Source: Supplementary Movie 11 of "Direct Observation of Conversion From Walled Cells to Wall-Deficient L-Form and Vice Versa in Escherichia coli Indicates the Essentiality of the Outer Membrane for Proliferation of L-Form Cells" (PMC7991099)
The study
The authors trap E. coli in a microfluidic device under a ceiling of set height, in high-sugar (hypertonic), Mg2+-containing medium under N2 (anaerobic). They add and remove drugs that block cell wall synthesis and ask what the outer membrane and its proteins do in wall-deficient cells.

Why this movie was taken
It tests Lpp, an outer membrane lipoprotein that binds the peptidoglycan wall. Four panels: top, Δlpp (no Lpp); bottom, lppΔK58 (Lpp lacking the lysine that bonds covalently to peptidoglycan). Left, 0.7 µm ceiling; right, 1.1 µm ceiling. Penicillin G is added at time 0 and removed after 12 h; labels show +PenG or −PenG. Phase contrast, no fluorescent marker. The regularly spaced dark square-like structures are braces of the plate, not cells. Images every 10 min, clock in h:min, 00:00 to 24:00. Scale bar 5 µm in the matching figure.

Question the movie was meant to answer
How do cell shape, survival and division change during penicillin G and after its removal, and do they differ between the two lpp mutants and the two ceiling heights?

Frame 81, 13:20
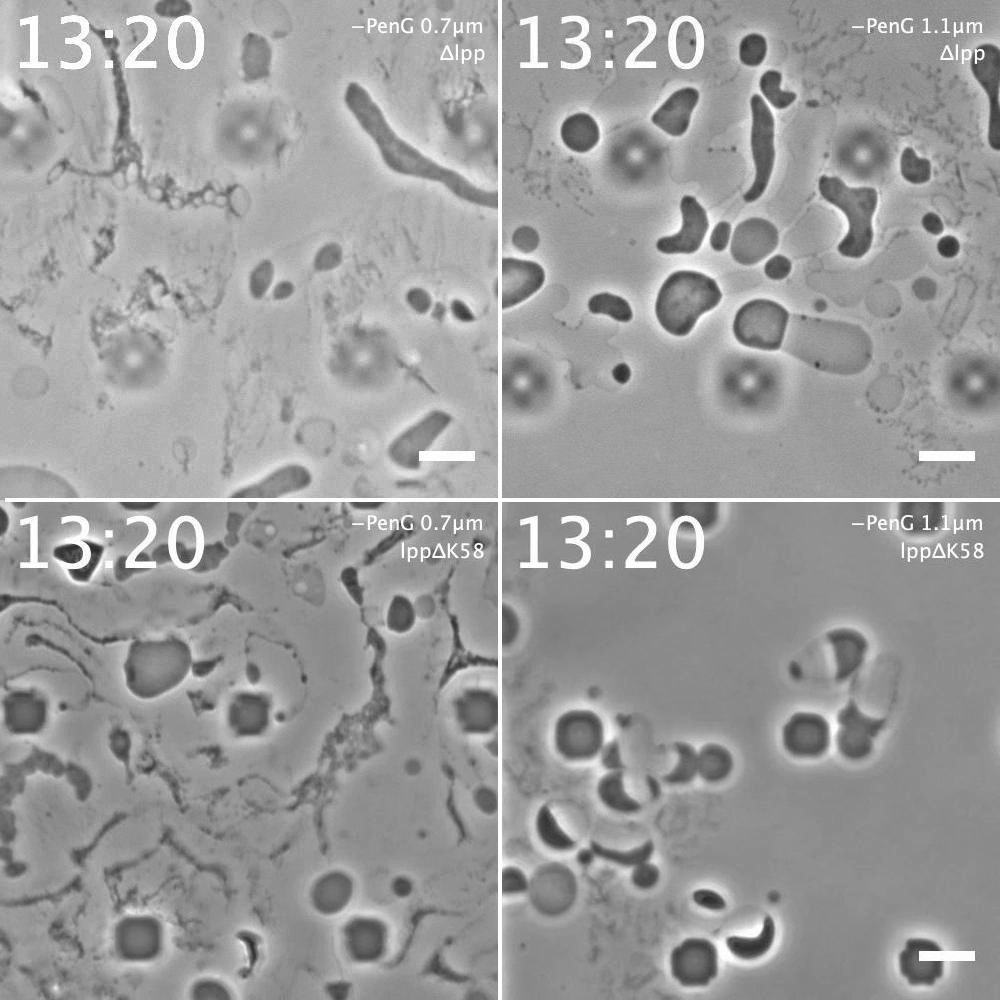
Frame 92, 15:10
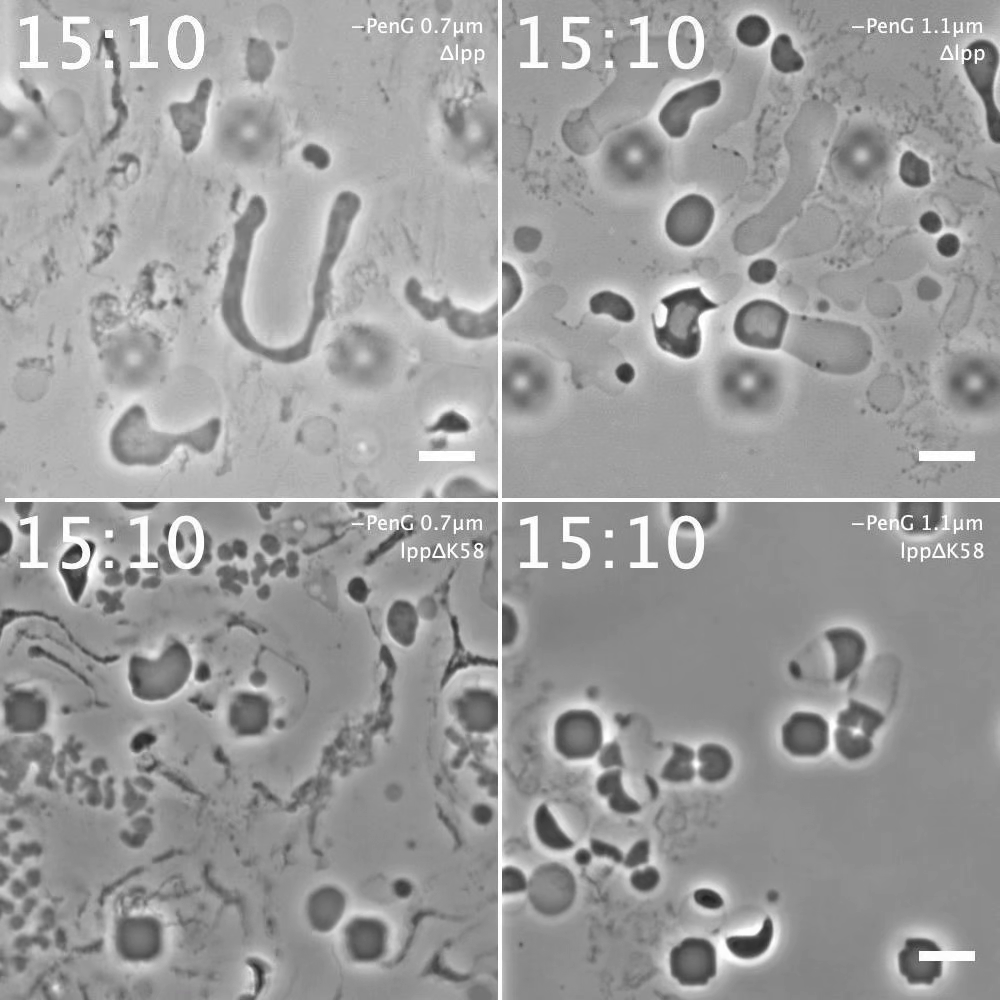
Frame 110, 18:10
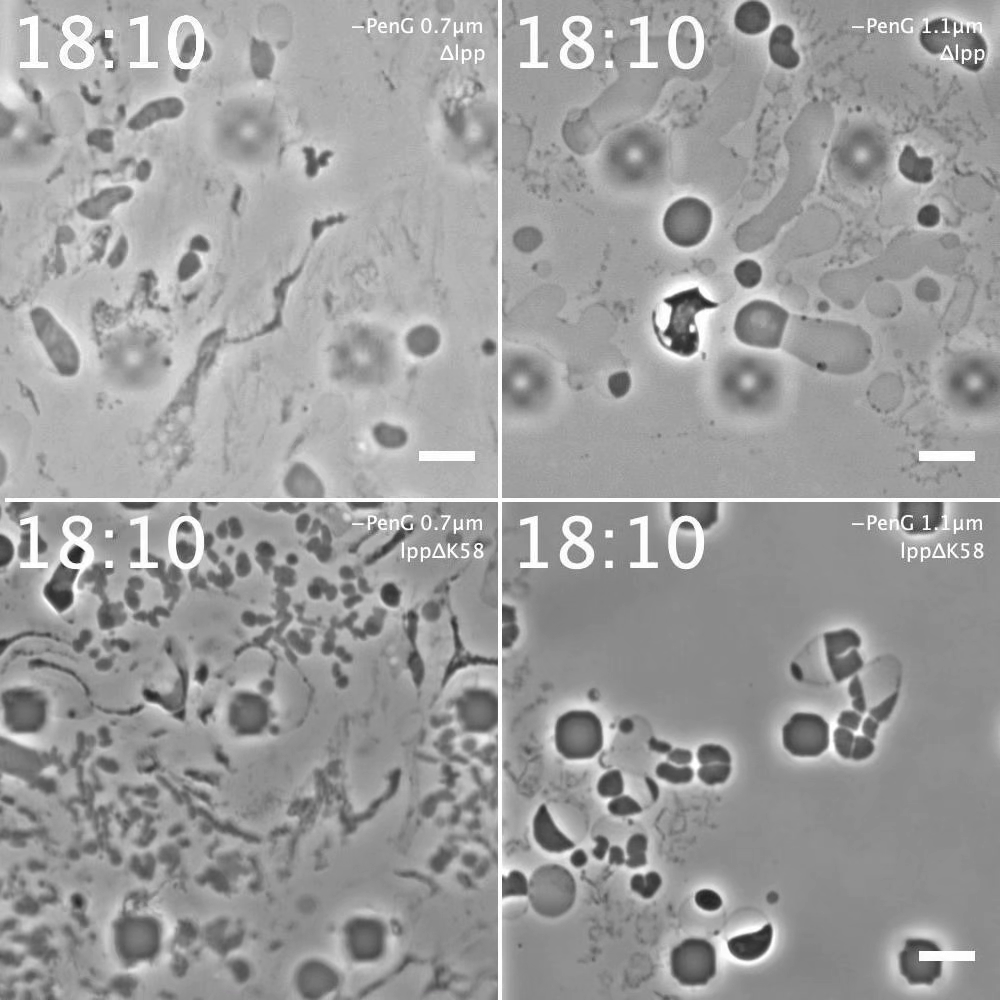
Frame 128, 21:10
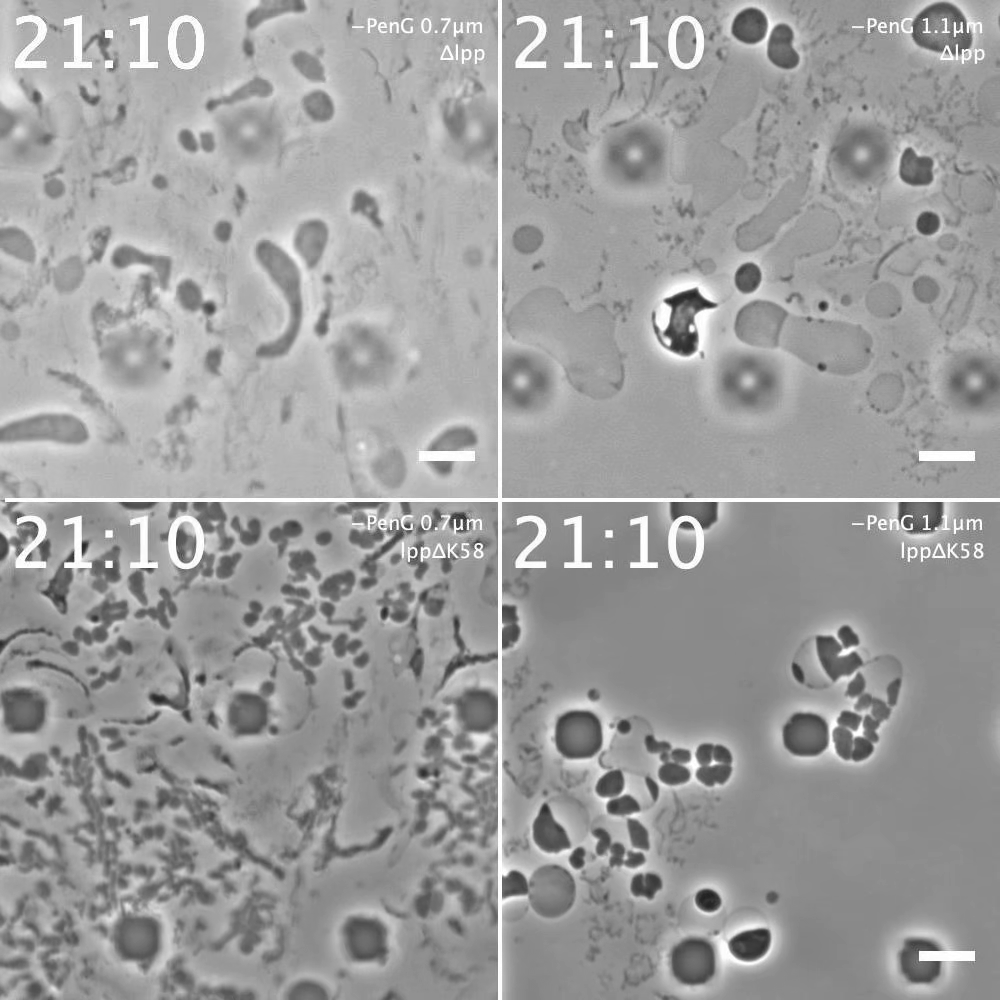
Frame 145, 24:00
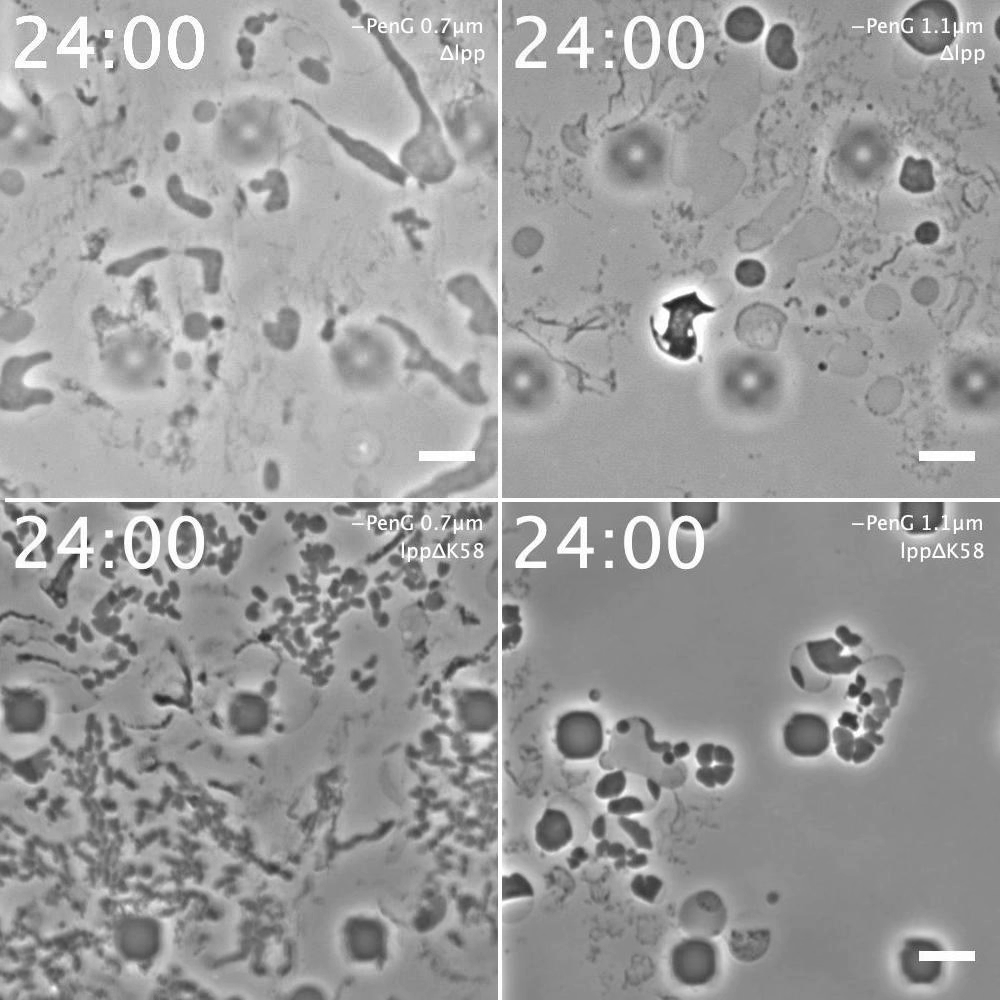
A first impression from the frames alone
Cytoplasm subdivides into many units inside old outer-membrane sacs, with little net growth. Seen: the area covered hardly increases after about 04:20, yet after drug removal straight clefts cut existing bodies into pairs and clusters, some lying along or inside a pale sac that persists to 24:00. Inference: septation restarted on stored cytoplasm, a reductive division, and the inner membrane (perhaps with wall) divided while the old outer membrane stayed shared. Several protoplasts in one outer membrane would show that division of the two membranes can stay uncoupled during recovery as well as under penicillin.

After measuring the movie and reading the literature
Trapped cell contents split within the old envelope
After penicillin is washed out, 5 of 10 large swollen bodies of an outer-membrane-tether mutant cut up their cytoplasm beside a pale sac left by the old envelope, and in the two measured the pieces multiplied much faster than the total area, an event the authors themselves report except for the area measurement.

When wall synthesis is blocked, E. coli swells into a wall-deficient body; when the drug goes, it must rebuild a wall and divide again. The first reader saw recovery in lppΔK58 under the 1.1 µm ceiling as slicing of stored cytoplasm inside old outer-membrane sacs.

What that reading most needs is untested: there is no outer-membrane, periplasm, wall or FtsZ marker here, and my attempt to trace one outline round a whole cluster failed in all five cut bodies.

The slicing is real, but in 5 of 10 large bodies, by eye. Three become clusters, one splits in two, one sheds a piece; five are not cut, and two of these lyse. A waist or cleft appears from about 50 to 150 minutes after drug removal in the two bodies followed, then roughly perpendicular cuts give about seven to nine pieces. The panel is blurred at frames 60 to 100, but cuts begin within the blur and persist when it sharpens.

The claim of little growth is half right. From frame 78 to 132 the left cluster's area rises 4 to 6% across three thresholds while one body becomes about seven; the right rises 45 to 51% while one becomes about eight. From sharp frame 50 the rises are 11 to 20% and 53 to 57%. Cutting outruns growth in both measured clusters, but growth is not absent, and projected area is not volume.

A pale sac adjoins all five cut bodies, and pieces line its inner edge in the right cluster. One daughter lyses alone between frames 134 and 140, so at least that one was sealed off. Whether sisters share an outer membrane remains inference.

Similar cutting occurs in wild type after cefsulodin (at least 7 of about 10 bodies), in part of Δpal, and less cleanly in ΔompA; in wild type after penicillin at this height 0 of about 9 large bodies became clusters. My automatic counter was unreliable in that control, hence the eye counts. There is one field per condition.

The source paper already says all of this except the numbers: cytoplasm divided into small portions while the outer membrane remained intact, this very field in Figure 6B, independent division of the inner membrane plus wall, and the admission that an outer membrane around each portion could not be excluded. Size-reducing division of giant E. coli protoplasts is also in print. The finding is sound in outline and already reported.

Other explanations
1. Each piece has its own closed outer membrane and lies beside or over an old empty sac: 0.35. For: no enclosing outline in 5 of 5 clusters; some pieces bulge past the old contour. Against: pieces lie on the inner side of an intact outline in the right cluster, and in Δpal and WT cefsulodin. Untested: no marker.
2. Blebbing or fragmentation by membrane forces: 0.15. For: L-forms can divide without FtsZ. Against: straight, roughly perpendicular successive cuts, only after drug removal.
3. Plasmolysis or dying cytoplasm: 0.05 for the cut bodies; it fits the unsplit dark crescents and some very dark pieces at frame 145.
4. Focus artefact: under 0.03.
5. Ordinary growth-coupled division: rejected as the whole account, since area does not double with number; partly true of the right cluster (+45 to +51%). Projected area is not volume, so a change in thickness is not excluded.

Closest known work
PMC7991099 (source; opened): nearest; same field, observation and interpretation with the same caveat. Left over: the fraction of bodies cut (5 of 10) and area against number.
PMC6463199 (opened in passages): nearest other paper; E. coli giant protoplasts after ampicillin removal go from 10 to 49 cells in 8 h with falling volume per cell, and FtsZ involvement is examined. Same: division that reduces size. Differs: the passages read do not address several units in one outer membrane.
PMC11589767 (opened in part): same group; return by septal wall synthesis and FtsZ-dependent division; shared sac not described in the part read.
PMC5533458 (opened in passages): envC nlpD chains with shared septal wall and partly constricted outer membrane, in walled cells.
PMC7066135 (search abstract only): Pal and outer membrane constriction.

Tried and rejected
Integrated darkness as mass: rejected, follows focus. Simple thresholds for unit number: undercount touching pieces; replaced by bright-ridge cuts with inspection. The ridge count failed its negative control, wandering between 3 and 9 in WT PenG 1.1 µm where bodies stay whole by eye, so fractions of bodies cut come from eye counts only. Whole-panel area includes braces, debris and lysed bodies; rough comparison only. Tracing one sac round a whole cluster: failed in 5 of 5. 'Hardly any growth' as a general claim: rejected for the right cluster at all three thresholds. First script failed on an import.

